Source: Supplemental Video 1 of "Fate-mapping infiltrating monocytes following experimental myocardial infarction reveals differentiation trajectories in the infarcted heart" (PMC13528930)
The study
The authors use genetic labelling, single-cell RNA-seq and imaging in mice to follow monocytes that enter the heart after ischemia-reperfusion injury, and examine type I interferon signalling in them.

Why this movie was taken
A wild-type donor heart, kept 1 h in cold ischemia, was transplanted into the neck of a recipient mouse (Ccr2-CreERT2 Rosa26-LSL-tdTomato Mx1-GFP in the Results; Methods name only Mx1-GFP), so genetically labelled cells come from the recipient. At 24 h the beating graft was fixed to a chamber in the anaesthetised, ventilated mouse and imaged by two-photon microscopy. GFP reports Mx1 expression (type I interferon response); tdTomato marks Ccr2-lineage cells; injected 655 nm Qdots mark the lumen of coronary veins. Colours are not stated; presumably green, red and pink/magenta respectively. Single 3D-box view, 27 frames; printed clock 0 to 8 min 29 s (about 20 s per frame); scale bar 20 µm.

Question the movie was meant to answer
Where are the GFP-reporter and tdTomato cells relative to the vessel, and how do they behave over time?

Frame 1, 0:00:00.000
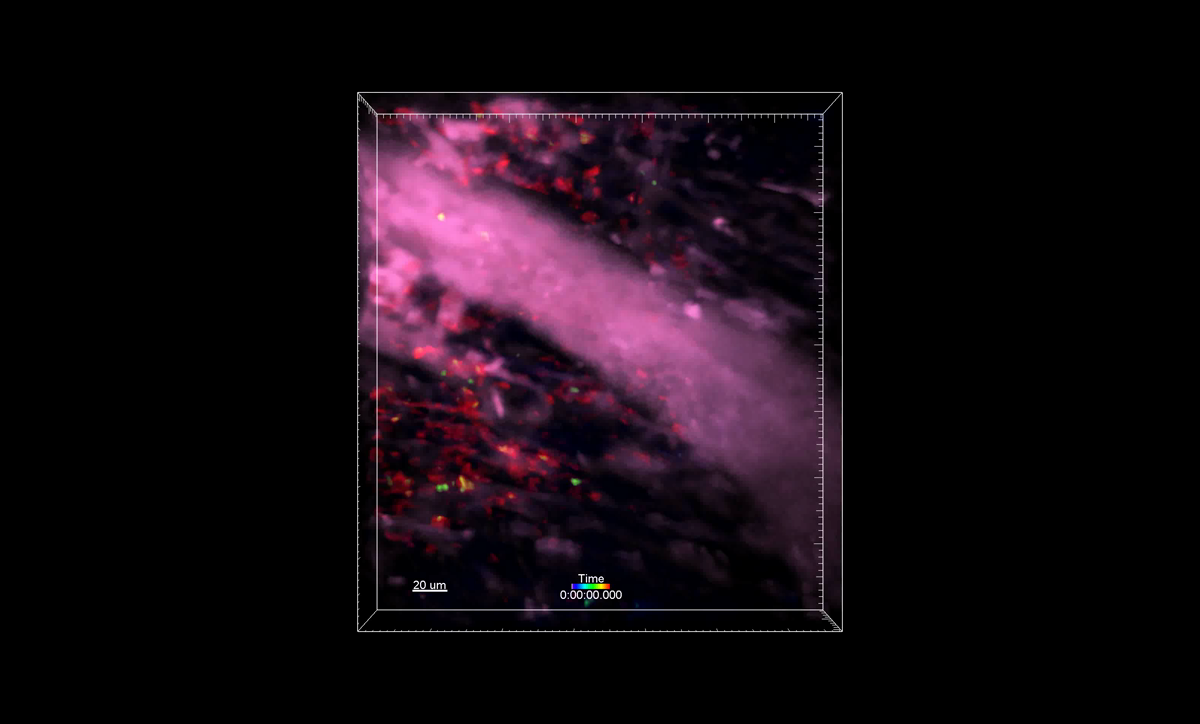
The graft is refilling with its recipient's white cells a day after reperfusion. Normally a coronary vein drains blood from the capillaries between the cardiomyocytes. After ischemia, its activated endothelium becomes a site where circulating Ccr2+ monocytes can roll, arrest and cross into the muscle. Because the donor is unlabelled, every tdTomato or GFP cell must have come from the recipient. The test is whether these cells switch on the type I interferon target Mx1 while still at the vessel or only once in the tissue.

The vein is perfused, its Qdot-filled lumen roughly 60 µm wide, with smaller filled profiles alongside that are probably side branches and capillaries. Recruitment is already well advanced: Ccr2-lineage cells lie outside the lumen on both flanks, most densely in the tissue on one side, some drawn out as if squeezed between muscle fibres. Mx1-GFP is on in only a minority. Some of these signals overlap tdTomato, while others are GFP alone, perhaps monocytes that escaped Cre labelling or other interferon-responding leukocytes. One compact double-positive spot and a fainter one overlie the vein, so reporter-positive cells may already be in the blood or on the wall, but this projected view cannot separate lumen from overlying tissue. Movement is still untested.

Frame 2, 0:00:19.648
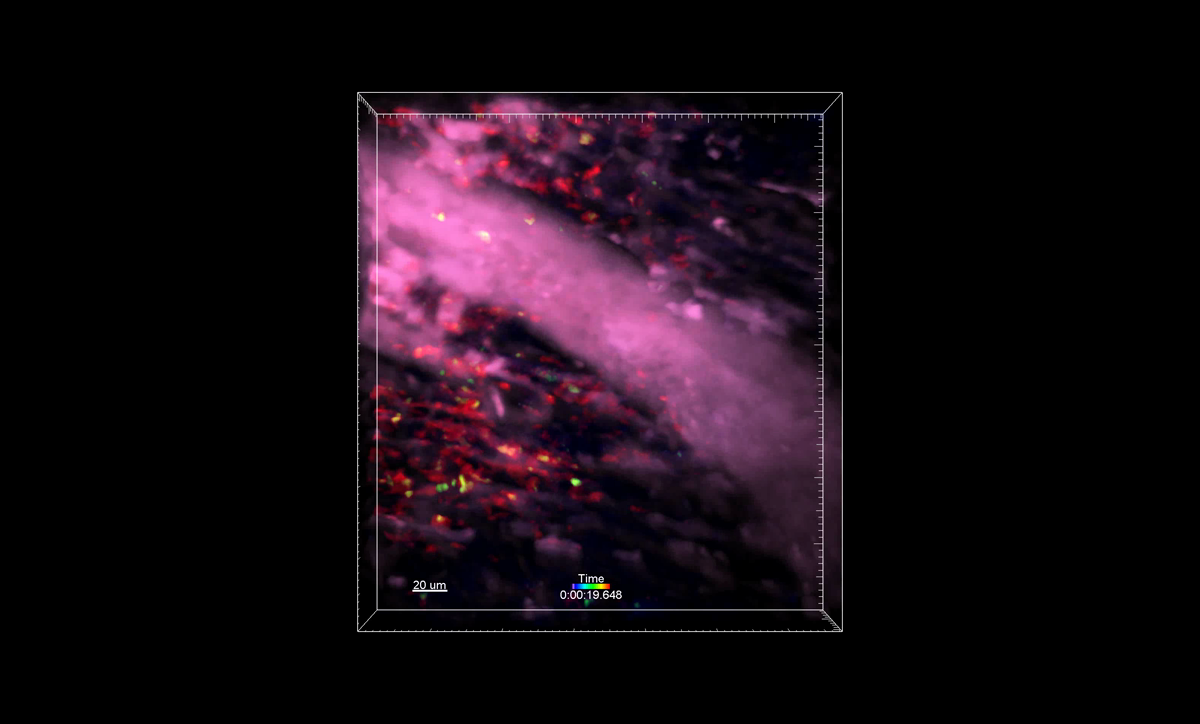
The Ccr2-lineage cells in the muscle are holding their places: over these 20 s the clusters and elongated cells on both flanks keep the same arrangement, as expected of cells already lodged between fibres, though slow crawling would not show yet.

The two double-positive spots over the vein also stay put. Cells carried freely in venous blood would normally cross this field in a second or so, so these are either stuck to the endothelium or lying in tissue above or below the lumen. A third becomes clear over the vein near its edge. A faint tdTomato signal already marked this exact place at 0:00, so the cell was probably there all along and has become visible, rather than arresting just now.

Mx1-GFP looks stronger and shows in more spots, but this is not interferon induction, since transcription, translation and GFP maturation take far longer. The first frame is dimmer and coarser for tdTomato and the Qdots too, so image quality or a small depth shift in the beating graft explains it better. The first frame therefore probably undercounted reporter-positive cells.

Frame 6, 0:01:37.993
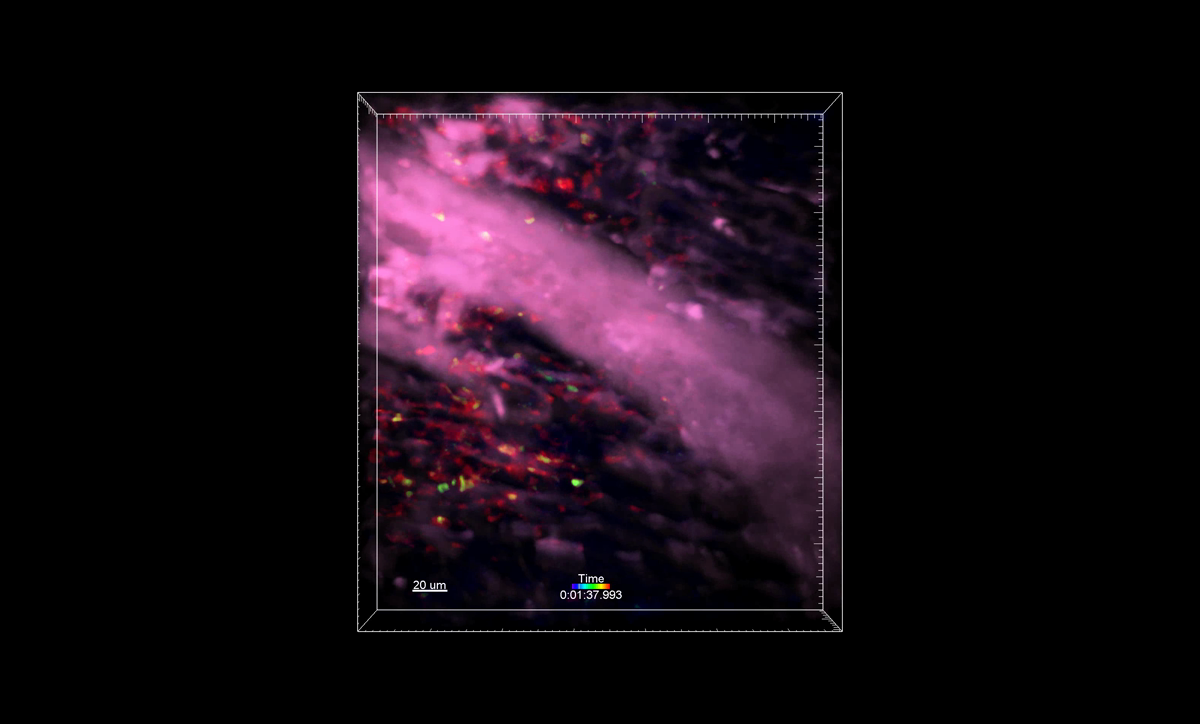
The Mx1-GFP, Ccr2-lineage cells over the vein are firmly held. All three, including the one that appeared in the last frame, stay within about 2 µm of their positions for 78 s. In other vascular beds, monocytes patrolling the endothelium typically cover around 10 µm per minute, so such crawling should have been obvious. Integrin-mediated arrest on the wall, or lodging in tissue above or below it, fits better; this view still cannot say which.

In the muscle, the brightest GFP-positive cells also keep their places, arguing against rapid migration but not slow crawling. Beside the dense cluster, a reporter-positive cell or pair now appears as a longer, thinner streak along the fibres, perhaps extending between them. On the opposite flank, one tdTomato signal becomes compact and bright while its neighbours fade. This may be a cell rounding up, but a depth shift would produce the same mix, so the fading does not show cells leaving.

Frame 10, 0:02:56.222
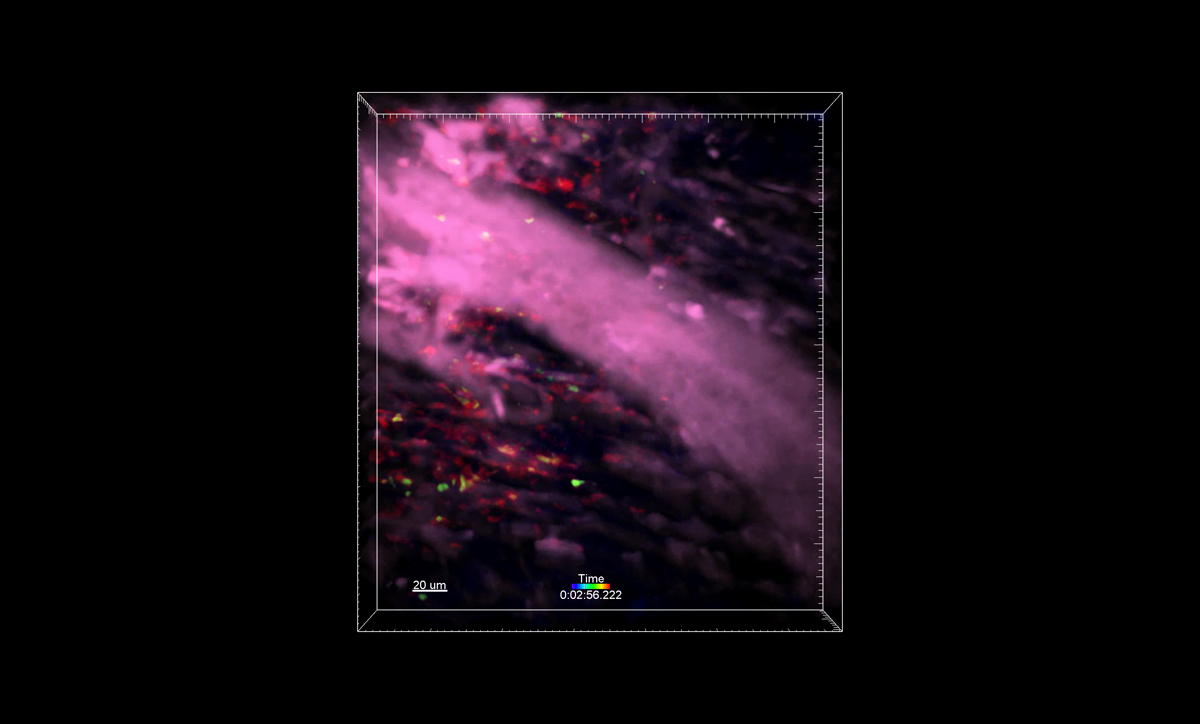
The Mx1-GFP, Ccr2-lineage cells over the vein remain arrested. All three stay within about 2 µm of their places, so two have now held for almost 3 min and the third for over 2.5 min. Patrolling at the speed seen in other vessels would have carried them some 25 to 30 µm along their paths. If they are on the endothelium, they are probably gripping it through integrins such as VLA-4 or LFA-1 against venous flow. None visibly crosses the wall, and cells lying above or below the lumen would look the same.

The reporter-positive cells among the muscle fibres, including the brightest GFP-only one, are equally settled. On the opposite flank, the compact tdTomato cell keeps its shape and still has neighbours beside it, which further weakens any reading of departure. tdTomato has fallen to about half across the dense cluster since 0:39, more than GFP has, without cells moving away, so this is probably depth or bleaching rather than loss. Of the small GFP spots near the margins of the volume, one was already faintly there at 0:20, so these are not clear arrivals.

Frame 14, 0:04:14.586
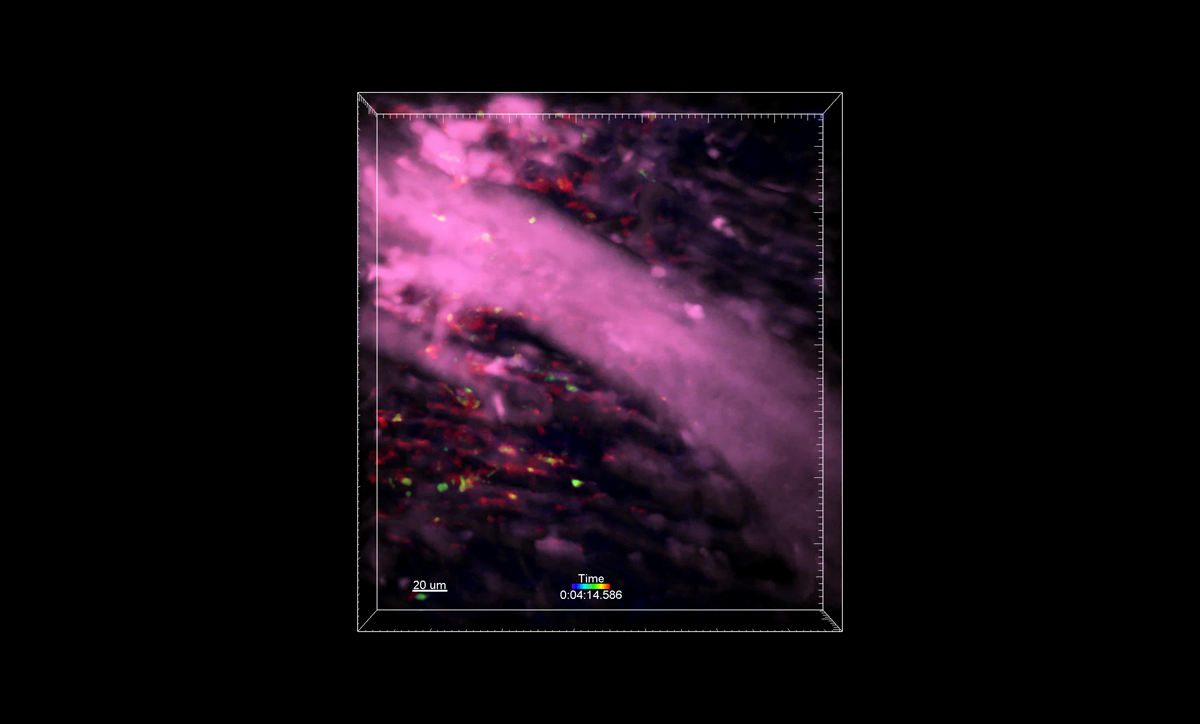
The Mx1-GFP, Ccr2-lineage cells over the vein remain anchored, but being held does not make them rigid. All three stay within about 2 µm, two now for over 4 min. The one nearest the vein's edge goes from a flattened crescent to a compact spot around 3:55 and stays so, perhaps by actomyosin contraction, though a slight tilt or depth change could do the same. None is seen crossing the wall.

Along the opposite margin, a row of double-positive spots persists just outside the lumen, so interferon-responding monocytes probably also occupy the perivascular space.

In the muscle, cells seem to change shape more than they travel. The compact tdTomato cell becomes irregular again, which weakens the idea of sustained rounding, and a thin GFP streak replaces a small spot farther out on that flank. The GFP spot at the far margin persists in place and brightens, more likely coming into focus than arriving.

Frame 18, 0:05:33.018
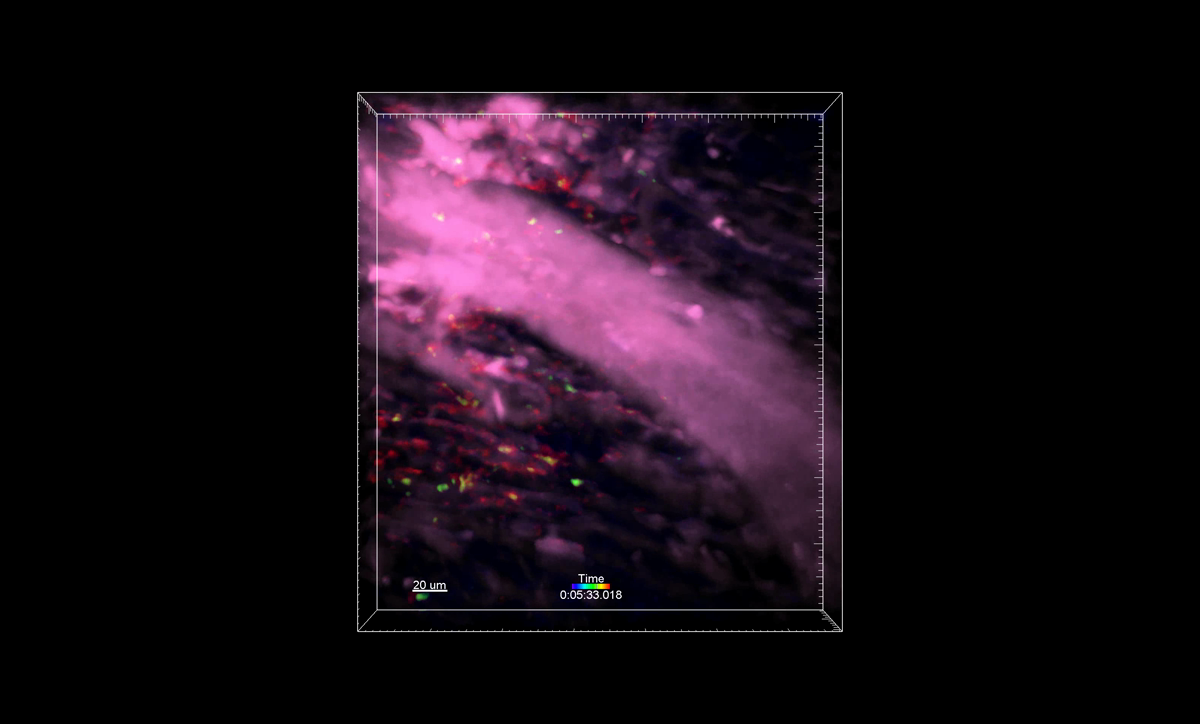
More Mx1-GFP signal shows over the vein, but this is probably not a fresh recruit. At 4:53 two faint GFP spots with little tdTomato lie beyond the arrested cell nearest the edge, about 8 and 18 µm from it. The farther one had flickered into view at the same place at 0:20, 1:38 and 3:35, so its cell was more likely present throughout and is coming into focus. It brightens strongly only at 5:33, when it also lies nearer its arrested neighbour, at about 16 µm. That may be a first small shift of the cell or a different part of it becoming visible. tdTomato now shows near the closer spot, which suggests a Ccr2-lineage cell there. No approach or rolling is seen.

The three earlier cells stay anchored, two now for over 5 min, although the middle one dims at 5:33. Two further dim GFP spots have shown farther across the vein since about 4:34. Over the Qdot-filled side branch, a bright streak gives way by 4:53 to a compact spot that persists, perhaps a cell rounding up or a different one coming into view.

In the muscle, the brightest GFP-positive cells do not travel. The perivascular row dims while a tdTomato cell on the opposite flank shows more GFP; such mixed changes within a minute suggest shifting depth, not reporter induction or loss.

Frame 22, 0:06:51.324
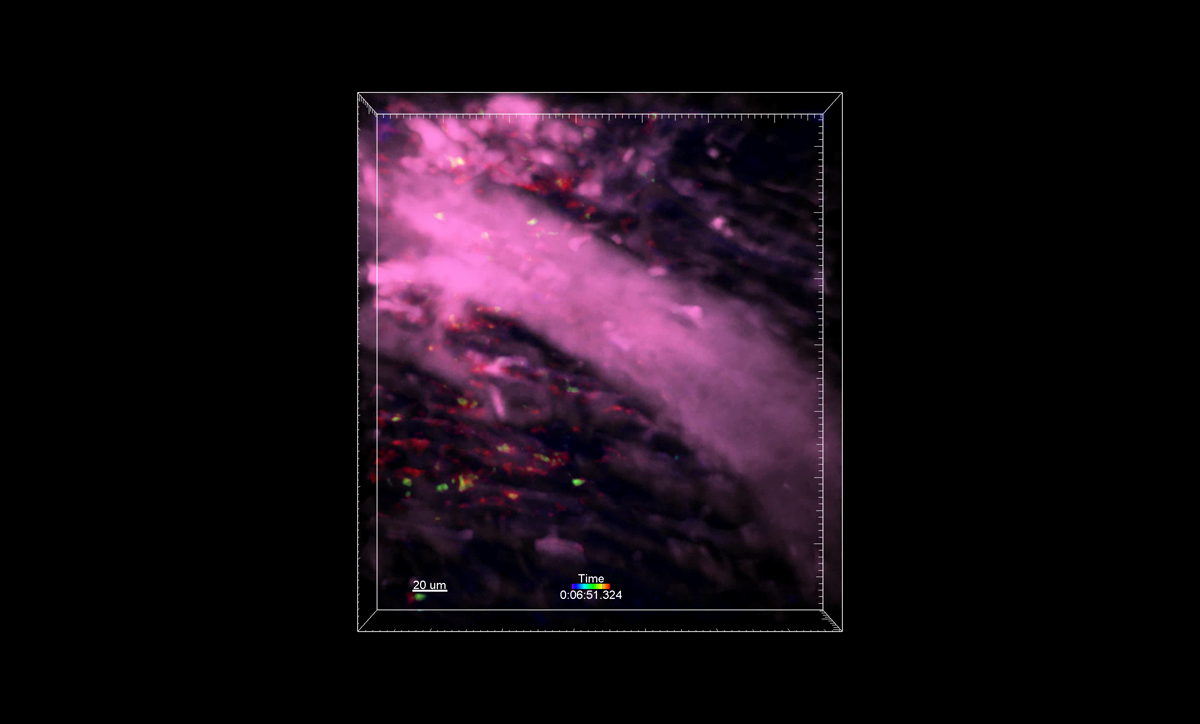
One interferon-responding cell over the vein may be creeping. From 5:33 its Mx1-GFP spot thins, is a flat streak by 6:12 and a faint, broken one by 6:51, while its centre shifts about 3.5 µm toward the arrested cell nearest the wall. Since 5:13 the shift is about 7 µm, roughly 4 µm per minute, slower than the 9 to 17 µm per minute reported for patrolling monocytes in small vessels (PMC5742122). The arrested cell and a tdTomato spot close by stay put, so the whole field is not sliding. The cell could be stretching along the endothelium, but a slanted cell passing through a changing depth would look the same. No rolling or crossing is seen, and fading this fast is not normal GFP turnover.

The fainter GFP spot closer to the arrested cell persists with tdTomato beside it. The three older cells stay anchored, two now for almost 7 min, and the one nearest the wall changes little in outline.

A Qdot-bright crescent about 10 µm long, without obvious GFP or tdTomato, becomes clear near the same wall by 6:32. It may be a phagocyte that took up Qdots, or simply a plasma pocket.

In the muscle, reporter-positive cells flicker in brightness and outline, but the brightest ones do not migrate.

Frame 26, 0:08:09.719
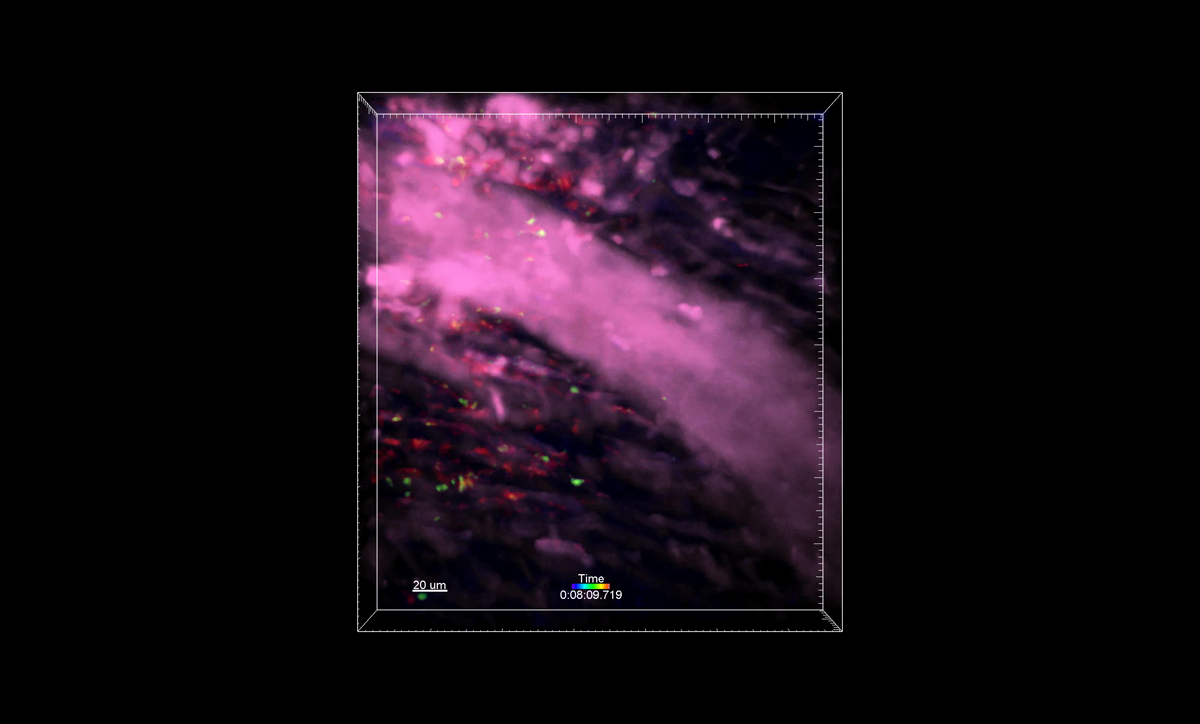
The Mx1-GFP signal that was shifting over the vein ends in a compact cell beside its arrested neighbour. At 7:10 the streak's former place is empty and two GFP fragments lie nearer the neighbour; by 7:30 they have joined into a bright body that holds its place to 8:09, about 9 µm from that neighbour, with a thin tail about 13 µm long. If this is one cell, it has moved about 12 µm in just over 2 min, around 5 to 6 µm per minute, and then stopped. But a weak GFP spot had marked this place since 4:53, with tdTomato beside it since 5:33, so a cell already there may instead be coming into focus as the other leaves it.

The original three stay anchored, two now for over 8 min, though these two dim. The two dim GFP-bearing spots farther across the vein have held since about 4:34. More double-positive signal appears at the side branch by 7:50, without a visible approach. No rolling or wall crossing is visible.

The Qdot-bright crescent becomes lobed and another Qdot-bright body rounds up, fitting either phagocytes changing shape or plasma pockets. In the muscle, a GFP-positive streak shortens into a compact spot without travelling, while the brightest cell stays put.

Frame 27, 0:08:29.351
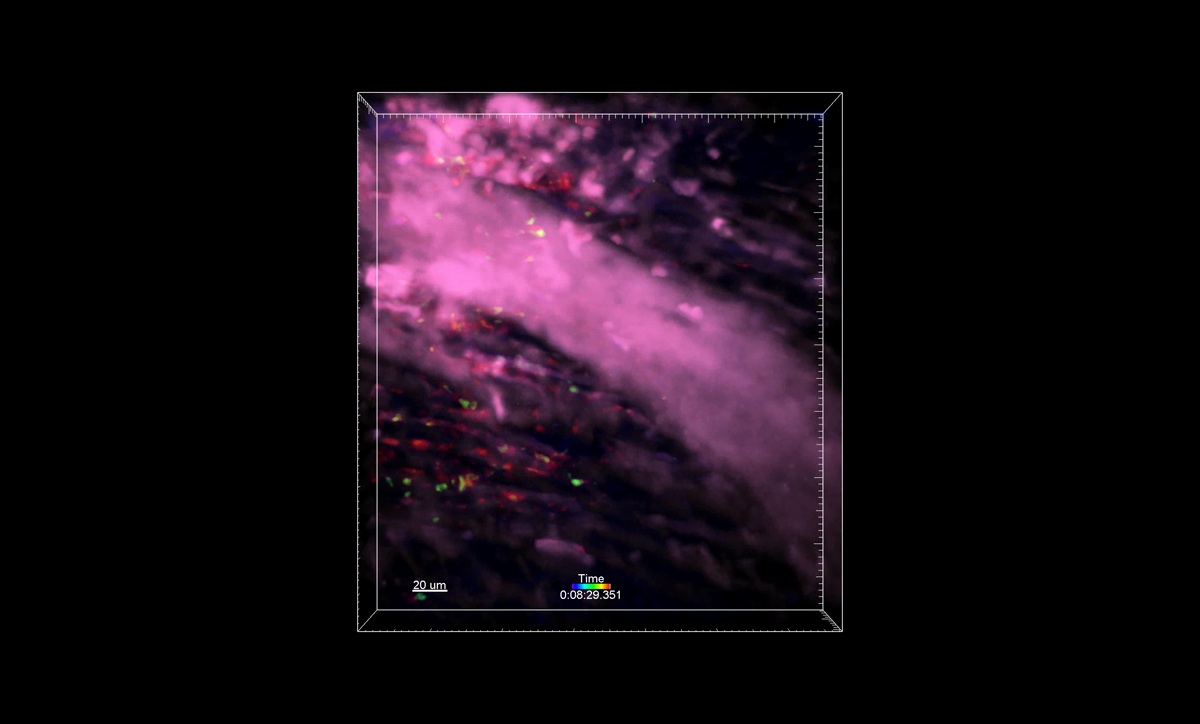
The vein ends the movie still holding its Mx1-GFP cells, and the compact one near the wall keeps its contact. It stays within about 1 µm of its 8:09 position, about 8 to 9 µm from its arrested neighbour. Its body broadens, the tdTomato that has lain beside it since 5:33 is now strongest, and its thin tail persists as broken fragments. This favours a Ccr2-lineage monocyte, perhaps spreading with a trailing process, although a second overlapping cell is possible.

The original three remain in place, two now for about 8.5 min; these two have become faint, while the two dim GFP spots farther across the vein persist. In the muscle, the brightest GFP cell stays put while others change only in outline or brightness. On the flank beyond the newest contact, Qdot signal outside the vein is about half as high again as at 0:39, against a tenth more in the vein. Leakage, uptake by phagocytes or a slow change of depth could each do this.

Interferon-responding cells thus occupy both the vein region and the tissue, and are mostly sessile on this timescale. GFP predates these minutes, so the movie cannot show where Mx1 was switched on, and no wall crossing was visible.

